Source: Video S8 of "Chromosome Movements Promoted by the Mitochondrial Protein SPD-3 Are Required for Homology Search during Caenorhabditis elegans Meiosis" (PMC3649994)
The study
The authors work on the germ line of the nematode C. elegans and ask how movement of chromosome ends on the nuclear envelope relates to homologous chromosome pairing, and whether mitochondrial function affects that movement. They use mutants, RNAi and sodium azide, an inhibitor of mitochondrial respiration.

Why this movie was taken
It is the no-azide control for the azide-treated worms. Young adult worms express SUN-1::GFP (the only signal, shown in grey). SUN-1 is an inner nuclear envelope protein that forms bright aggregates where chromosome ends attach in early meiosis. Transition zone nuclei (leptotene-zygotene) are filmed live in worms immobilised with levamisole. Z-sections 1 µm apart through the whole depth of the nuclei were taken every 5 s; the frames are probably maximum projections, though this is not stated for the video. Single panel; 71 frames; printed clock 0 to 5 min 50 s. Scale bar 15 µm.

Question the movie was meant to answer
How do SUN-1::GFP aggregates behave over about 6 min in worms not exposed to azide, as a baseline for the treated worms?

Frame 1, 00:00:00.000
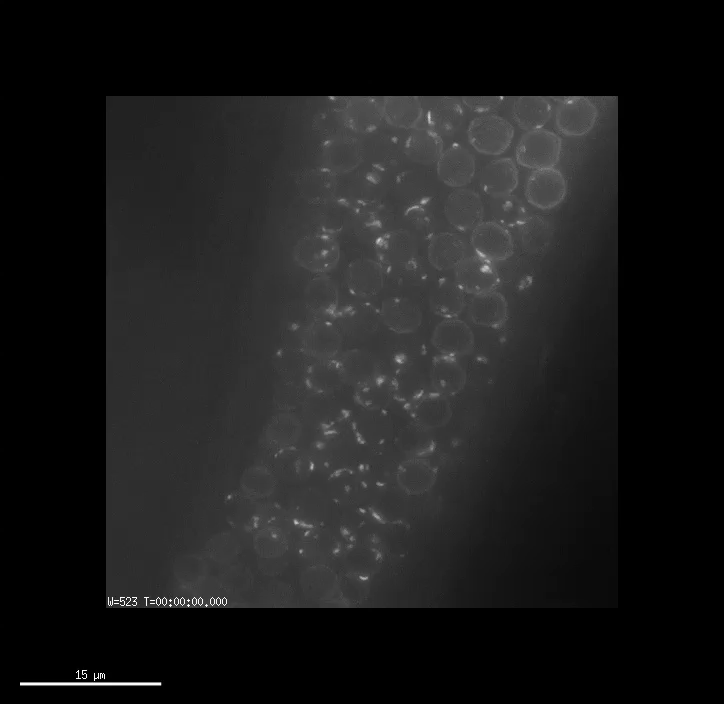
The gonad arm shown here holds germ nuclei entering meiosis, when each chromosome must find its homologous partner. From other work in C. elegans, one end of each chromosome, its pairing centre, attaches to the inner-membrane protein SUN-1. SUN-1 joins ZYG-12 in the outer membrane to bridge the envelope, and cytoplasmic dynein and microtubules pull on this link. Chromosome ends then slide along the envelope, meet and part, and SUN-1 gathers into patches where they cluster. Dynein needs ATP, so the study asks whether mitochondrial respiration supports the movement. This worm, without azide, supplies the baseline.

Many nuclei are already in the transition zone state: SUN-1::GFP is concentrated in several bright foci and elongated patches per nucleus, often grouped on one side, which suggests that several attached ends share a patch. The rest of the SUN-1 forms a faint rim around nuclei about 4 µm across. At one end of the region, nuclei have clearer rims and few foci, and at the other some have dim rims and almost none. These probably lie toward pachytene and the premeiotic zone respectively, though the frame does not establish the direction. A single time point cannot show motion; the next frames will test whether patches travel, fuse and split.

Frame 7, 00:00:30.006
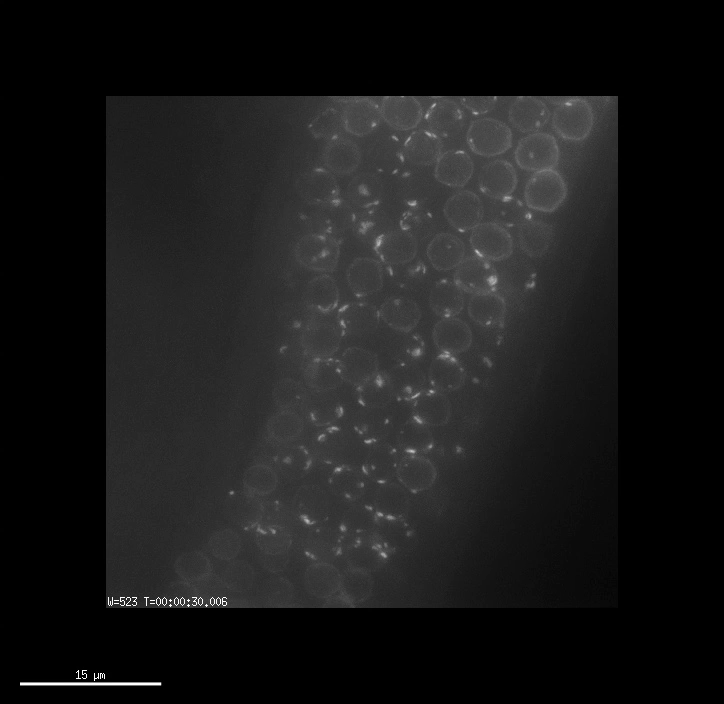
The attached chromosome ends are probably being pulled along the nuclear envelope. Within 30 s, SUN-1 patches in many transition zone nuclei take up new positions and shapes, while the nuclei hold their places in the gonad, so drift of the worm cannot explain most of the change. In one nucleus near the gonad margin, a bright patch stretches, runs from one side of the nucleus to the adjoining edge in about 15 s at roughly 110-180 nm/s, and becomes compact there, ending about 2 µm from its start at 0:30. Elsewhere, a long curved patch gives way to shorter patches and spots, and such rearrangements appear even between images 5 s apart. Dynein pulling on ends through SUN-1/ZYG-12 is the likely cause, with ends gathering into shared patches and separating again. Projection through the nucleus could, however, make patches on opposite faces appear to merge.

Activity is uneven: some patches mostly stay put, and the nuclei with clear rims and few foci change less. This agrees with their being at a different stage, but does not prove it.

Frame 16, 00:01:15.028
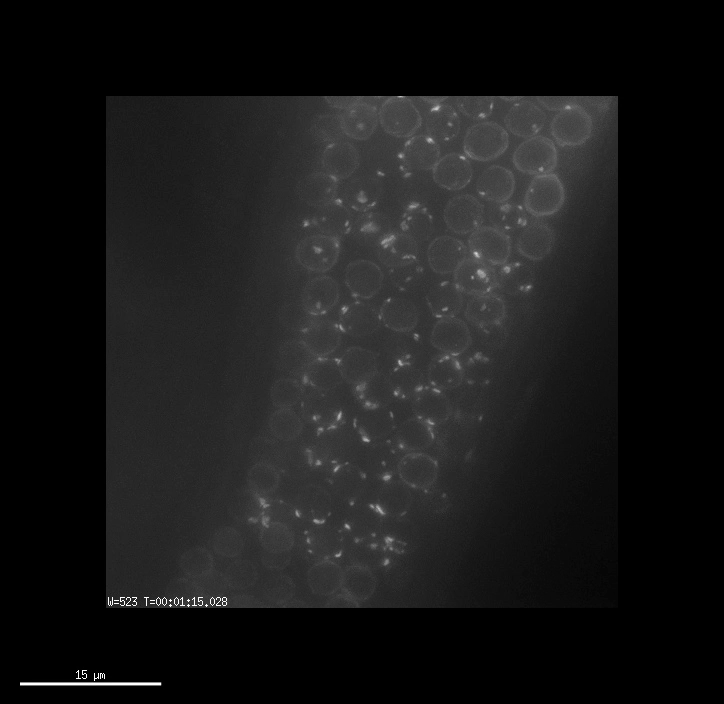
The transition zone nuclei keep reworking the grouping of their chromosome ends, with much of the motion staying within one part of the envelope. In one mid-region nucleus, a compact SUN-1 patch persists while smaller pieces beside it join by 0:50-1:00 into a long arc along the same side. The arc then breaks, and the compact patch itself slides along that side and joins the pieces by 1:15. In another, near the gonad margin, the patch opens into a ring-like shape, narrows to a bar and becomes compact again, ending about 1.4 µm from where it was at 0:30. Such reversals suggest that ends join and leave shared patches repeatedly, probably as dynein pulls in changing directions. This could let homologous ends meet while mismatched ones separate, but SUN-1 alone cannot show which chromosomes are involved.

Some nuclei with clear rims and few foci lie among active neighbours and gain no patches. This weakens reading stage from appearance alone, because their patches may lie outside the imaged depth.

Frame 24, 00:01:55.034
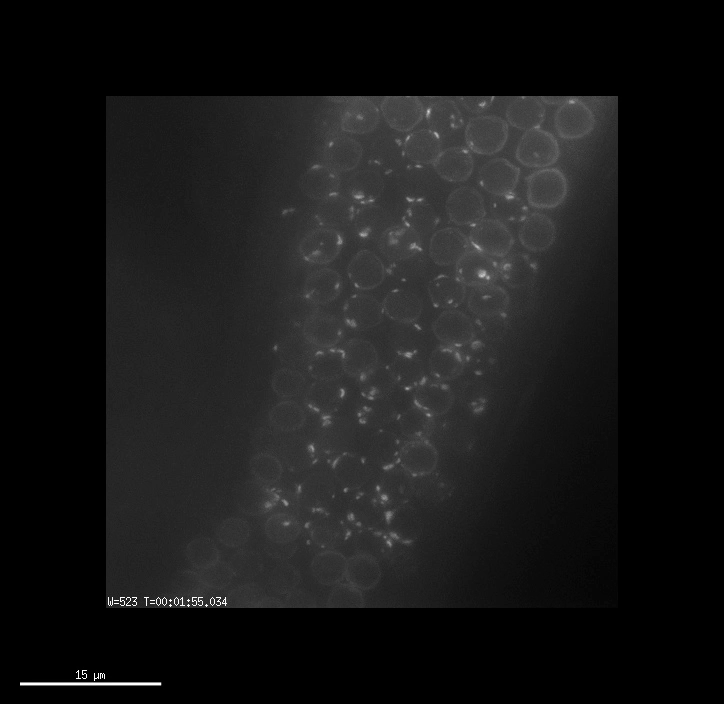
The transition zone nuclei keep moving their chromosome ends without slowing, so the forces on the envelope are sustained in this untreated worm. The clearest run is near the few-foci end, over a clear-rimmed nucleus that showed no patch at 1:15. A SUN-1 streak extends onto it from its edge at 1:30, a small spot stays behind, and the main patch travels about 2.5 µm to the far side by 1:50, then has turned back by 1:55. It slid into view and was not newly assembled; ends carried one way and then the other would fit dynein engaging microtubules in changing directions. It may belong to this nucleus or to an overlapping neighbour.

In one mid-region nucleus, two neighbouring SUN-1 patches stretch into a nearly continuous arc by about 1:30-1:35, then separate again, one ending farther along the nuclear edge. In the adjacent nucleus, a chain of patches draws together into a tight cluster by 1:55. Elsewhere, a compact group just over 1 µm across at 1:25 is drawn out into a bar nearly 2 µm long by 1:50. Stretching of this kind would fit ends in a shared patch being pulled different ways by dynein, though SUN-1 does not show the motors.

Over the interval, the nuclei also shift together by roughly 1 µm, probably because the worm moved slightly, so only motion relative to each nucleus counts.

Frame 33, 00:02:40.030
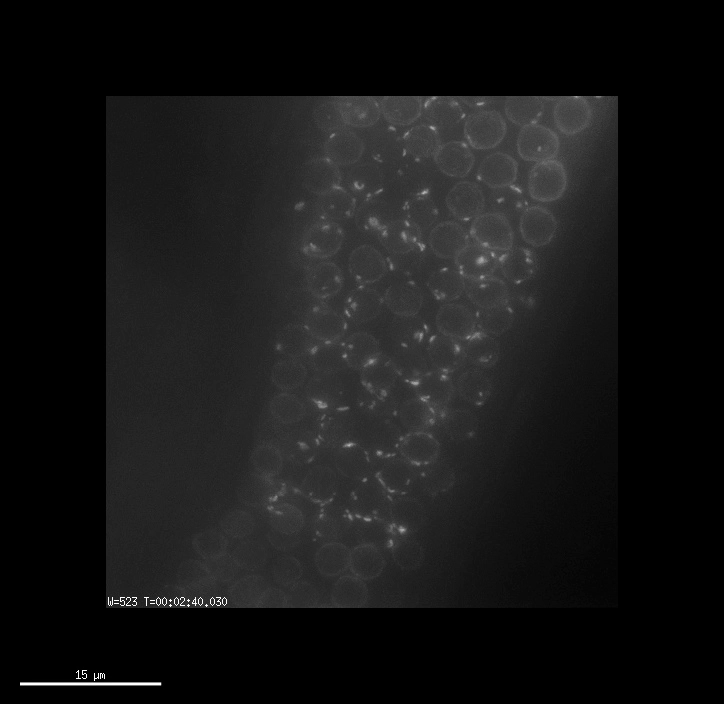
Different nuclei now show the two sides of this behaviour: chromosome-end groups can disperse within seconds or hold together for much longer. In a mid-region nucleus, the tight SUN-1 cluster noted at 1:55 opens into a chain by 2:10, regroups, and lies as separate spots around the nuclear edge by 2:40. Nearer the gonad margin, a bright compact patch stays near the centre of its projected nucleus throughout, while smaller spots around it change. Opposing pulls that roughly balance, or stronger links among clustered ends, could hold it there, but this is a guess.

There is still no sign of slowing. The travelling patch near the few-foci end moves back to the edge it came from, reaching it by about 2:10. It waits beside a neighbouring group until 2:35, then extends over the nucleus again at 2:40. The same ends thus appear to shuttle over one part of the envelope, though which of the overlapping nuclei owns them is unclear. The nuclei shift together by nearly 1 µm and some marginal rims become clearer, so a change in depth probably explains some other newly visible patches.

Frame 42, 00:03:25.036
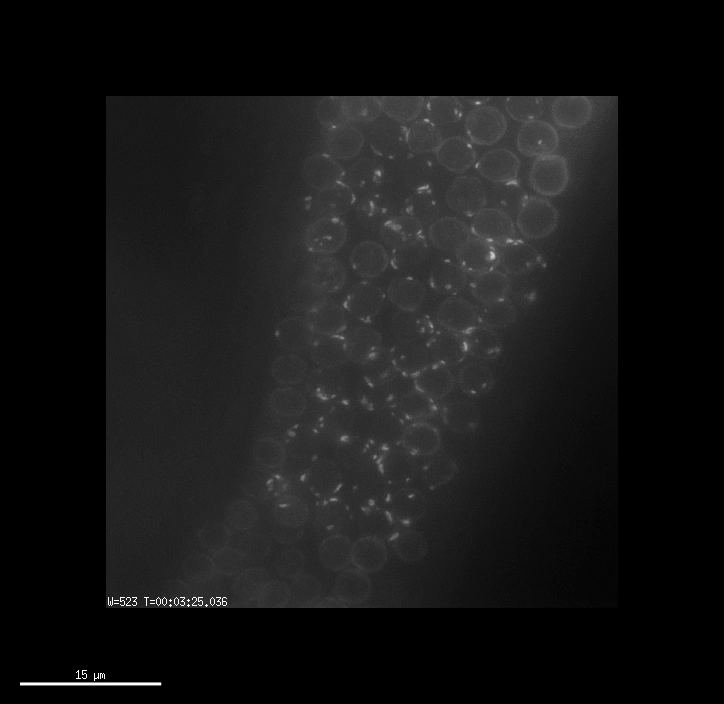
The pulling system can release even long-held groups of chromosome ends. The compact SUN-1 patch near the gonad margin stays over the centre of its nucleus until at least 3:10, elongates by 3:20 and lies at the nuclear edge by 3:25, roughly 1.3 µm away. Its earlier stability was therefore temporary, consistent with a balance of forces that then tipped, although release from a local anchor or rotation of the nucleus could also explain it. Because the envelope curves, its true path is probably longer than the projected one.

In a mid-region nucleus, a tight cluster stretches into a bar by 2:55, scatters into small spots by 3:00, and regroups into a ring-like set by 3:20-3:25. Just beside it, patches line up as a nearly continuous arc by 3:20, then partly separate within 5 s. Clear-rimmed neighbours still gain few foci. More than three minutes in, this untreated germ line shows no obvious decline in movement.

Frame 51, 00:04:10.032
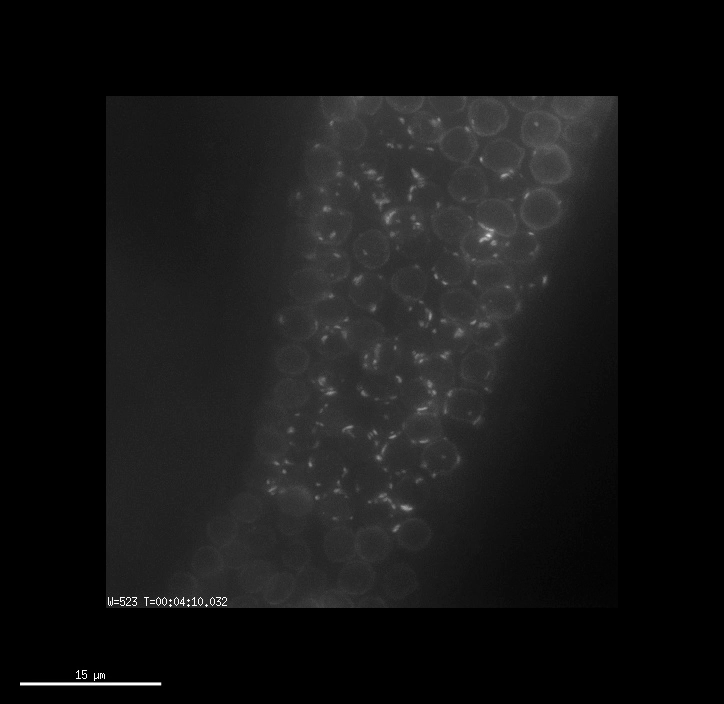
The chromosome-end groups are now being re-sorted within their own nuclei and brought together where nuclei meet, and movement shows no obvious decline past four minutes. The SUN-1 patch near the gonad margin that had just reached the nuclear edge elongates by 3:30 and bends into a hook by 3:40, then rounds up again at 3:45. By 3:50-4:10 it has shortened into a bar and drawn close against smaller patches already lying along the border with the next nucleus, forming the brightest group in the region. The several bars seen there are thus mainly separate patches coming to lie side by side, not clear fragments of the long-held one. Another patch from the opposite side of the junction moves in toward them from 3:50 and dims by 4:05. Directed pulls could gather these ends toward a shared site, but some of the patches probably lie in different nuclei and only overlap in projection.

In a mid-region nucleus, the ring-like set noted earlier resolves into roughly parallel bars by 3:40, then gathers into an arc about 2 µm long on one side by 4:00, still there at 4:10. This change from dispersed to one-sided would fit a shift in the net dynein pull.

The nuclei again drift together by about 1 µm, and some marginal rims sharpen, so patches newly visible there may reflect a change in depth.

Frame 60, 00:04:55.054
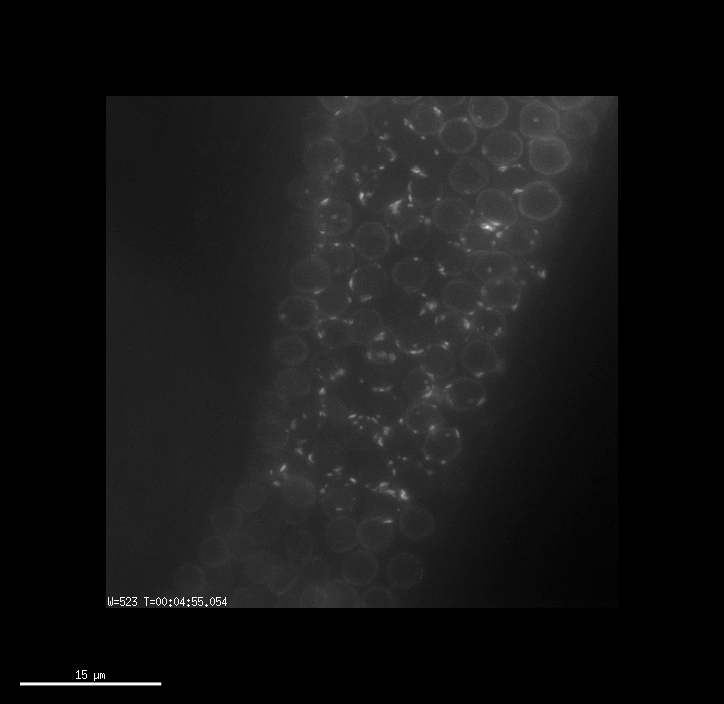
The transition zone nuclei are still redistributing their chromosome ends almost five minutes in, and different nuclei again move toward opposite outcomes. In one mid-region nucleus, the curved SUN-1 arc present at 4:10 breaks by 4:20-4:25 into a loose ring of small pieces, draws together at 4:30, opens again at 4:35, and is compact from about 4:40. In a nearby nucleus, a string of separate patches gives way by 4:25 to a short line along one edge, which persists to 4:55. A shared direction of dynein pull could hold ends there, but local tethering would look similar. Between these two nuclei, a third does the reverse: its bar bunches up at 4:50 and opens into a thin arc along the nuclear edge by 4:55.

The brightest group, where two nuclei overlap near the gonad margin, changes from several pieces to a compact bar but stays in place. Rearrangement therefore need not carry a group far, although this projection cannot tell whether both nuclei contribute to it. The nuclei drift together by about 1 µm, which does not account for these internal changes. The untreated baseline thus includes brief gathering, dispersal and pauses, without obvious overall slowing.

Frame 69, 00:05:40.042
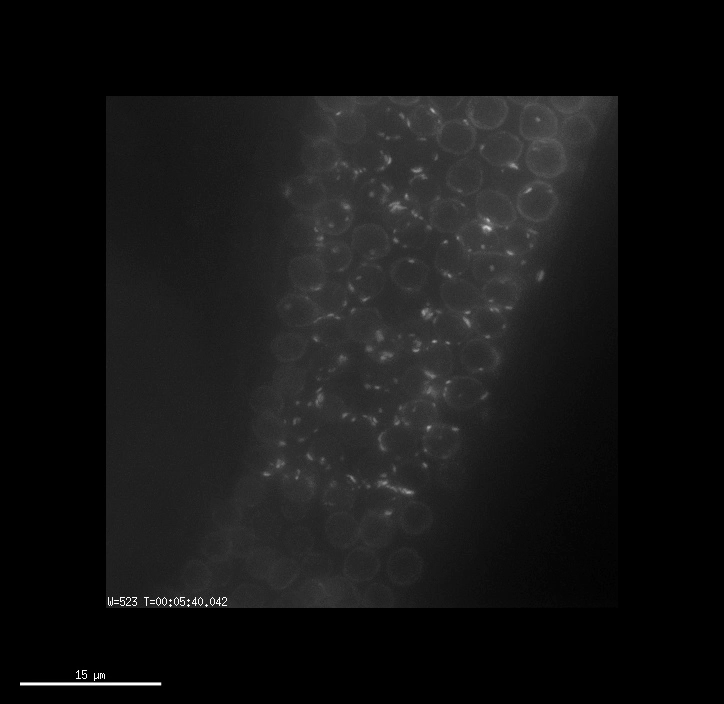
The transition zone nuclei are still pulling chromosome ends together and apart near the end of the recording, so the driving force lasts with no obvious decline. Beside the brightest group near the gonad margin, one SUN-1 patch lies separate at 4:55 and runs steadily to the opposite nuclear edge by 5:30, about 2.2 µm in 35 s or roughly 60 nm/s, and then stops there. The group itself stretches at 5:00, is more compact by 5:10 and stays in place. A sustained one-way run alongside a stationary group suggests that each set of ends is pulled separately, probably by its own dynein attachments.

In a mid-region nucleus, the thin arc that opened at 4:55 lasts until 5:10, then collapses at 5:15 into a compact patch with a few spots. The short line in the next nucleus, by contrast, keeps its place to 5:40, so some groups hold for over a minute. In a nearby nucleus, a lateral arc gives way to small spots by 5:20.

Near the few-foci end, a compact patch lengthens toward a separate cluster until the two form a nearly straight row by 5:40. They remain distinct until about 5:35 and the row is as long as a nucleus is wide, so it probably joins patches of neighbouring nuclei.

If this motion depends on respiration, azide should reduce such rearrangement; this control alone cannot show that, or that dynein is the motor.

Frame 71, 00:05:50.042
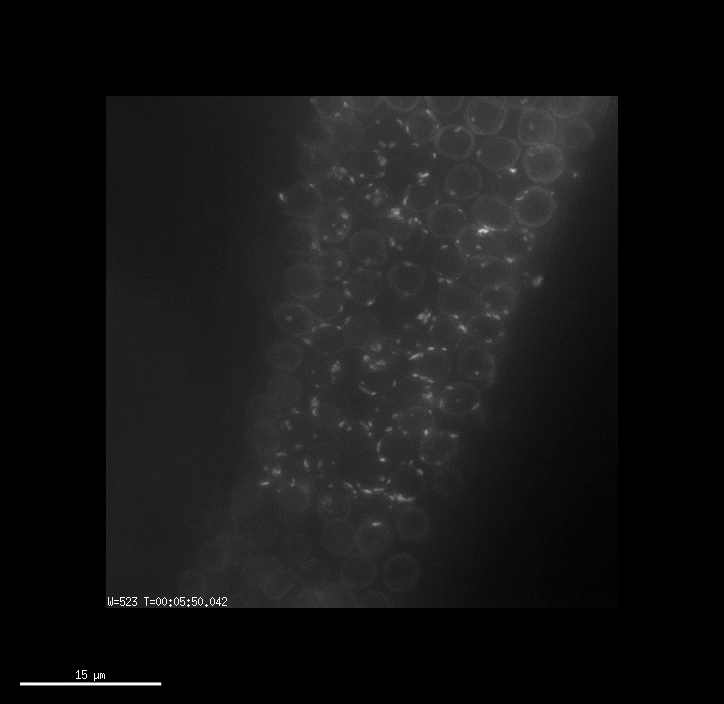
The transition zone nuclei are still rearranging their chromosome ends in the last 10 s, so the pulling system outlasts the recording. In one mid-region nucleus, a compact SUN-1 patch draws out into a bar about 1.5 µm long. Beside it, a few separate spots give way to a curved line along the nuclear edge, while nearer the opposite margin a line breaks into shorter pieces. The row near the few-foci end spans over 5 µm, longer than one nucleus is wide, and a gap opens in it by 5:50. It almost certainly combines patches from neighbouring nuclei.

The nuclei drift together by under 1 µm, which cannot produce these opposite changes. The baseline is therefore rapid, reversible regrouping with pauses in individual nuclei and no obvious overall decline over nearly six minutes. It shows that movement is sustained without azide, but not which homologues meet or whether respiration powers the motion.

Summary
In early meiosis, C. elegans chromosomes attach by one end to SUN-1 in the inner nuclear membrane. From other work, SUN-1 and ZYG-12 link these ends across the envelope to dynein and microtubules, whose pulling brings ends together and apart while homologues are sought (PMC9908027, PMC6823321). SUN-1::GFP patches report attached ends, singly or in groups.

At 0:00, transition zone nuclei carried several foci and elongated patches. Throughout the movie, patches shifted, gathered, stretched and separated, sometimes within 5 s. A patch near the gonad margin ran about 2 µm to the nuclear edge in the first 20 s. In a mid-region nucleus, an arc formed beside a compact patch by 0:50-1:00, then broke as the patch slid down to join it by 1:15. Near the few-foci end, a patch slid across a nucleus and back between 1:30 and 2:10. A long-held patch near the margin moved to the nuclear edge between 3:15 and 3:25, rounded up again at 3:45 and joined a group at the border with the next nucleus by 4:05. From there, one patch travelled about 2.2 µm to the opposite edge between 4:55 and 5:30. Regrouping was still visible at 5:40-5:50. Many clear-rimmed nuclei with few foci changed less. Shared drift of the nuclei cannot explain these changes, though projection and focus may explain some apparent fusions and appearances.

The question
Without azide, SUN-1 aggregates stay mobile for nearly 6 min: they travel along the envelope, appear to merge and split, and pause without settling permanently. The median projected step of foci corresponds to about 48 nm/s in the first 100 s and 43 nm/s afterwards, and the fastest tenth of steps to about 130 falling to 115 nm/s, so any slowing is slight. Earlier wild-type work found most aggregates at 40-160 nm/s, with most intervals between joining and splitting under 1 min (PMC2991264). The clearest evidence is 0:00-0:20, 1:30-2:10, 3:15-4:05 and 4:55-5:30.

The movie answers the baseline question clearly, and the study's azide movies give it meaning: the same measure falls to about 21 nm/s, near its floor, after both treatments (Videos S9 and S10). The speeds here are minimum estimates, because 5 s sampling can miss fast moves or confuse patch identities, and projection hides depth. It is one worm, and levamisole was present. It cannot by itself show azide's effect, the motor, or which chromosomes meet. Those need replicate worms, motor perturbation and pairing-centre labels.

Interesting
1. Clear-rimmed nuclei with few foci lie among active ones throughout (0:00-5:50). At the clear-rimmed end of the region, some nuclei show a single focus that still wanders, and foci there are slower, at a median of about 31 nm/s against 41-44 nm/s in the transition zone. They could have reached pachytene, when the attached end of the X is still seen to move (PMC6823321), or other patches could lie outside the imaged depth. The mixture is fairly certain, its cause is not. Deeper stacks, followed by staining for HIM-8, phosphorylated SUN-1 and SYP-1 in the same nuclei, would help.

2. One compact group stayed central until 3:15, reached the edge by 3:25, then came to lie against other patches by 4:05. This may mean balanced pulls, a releasable anchor or nuclear rotation. I am moderately sure of the pause and release, but not of the mechanism. Fast 3D tracking with pairing-centre and microtubule markers, with and without partial dynein depletion, would separate these.

3. Patches from what are probably neighbouring nuclei line up over about 5 µm at 5:45-5:50, and the brightest group stays where two nuclei overlap from 4:05 to 5:50. Shared microtubule tracks might favour facing surfaces. Confidence is low, since overlap or chance could do this. 3D maps of patch positions against randomised ones, with labelled microtubules, would test it.

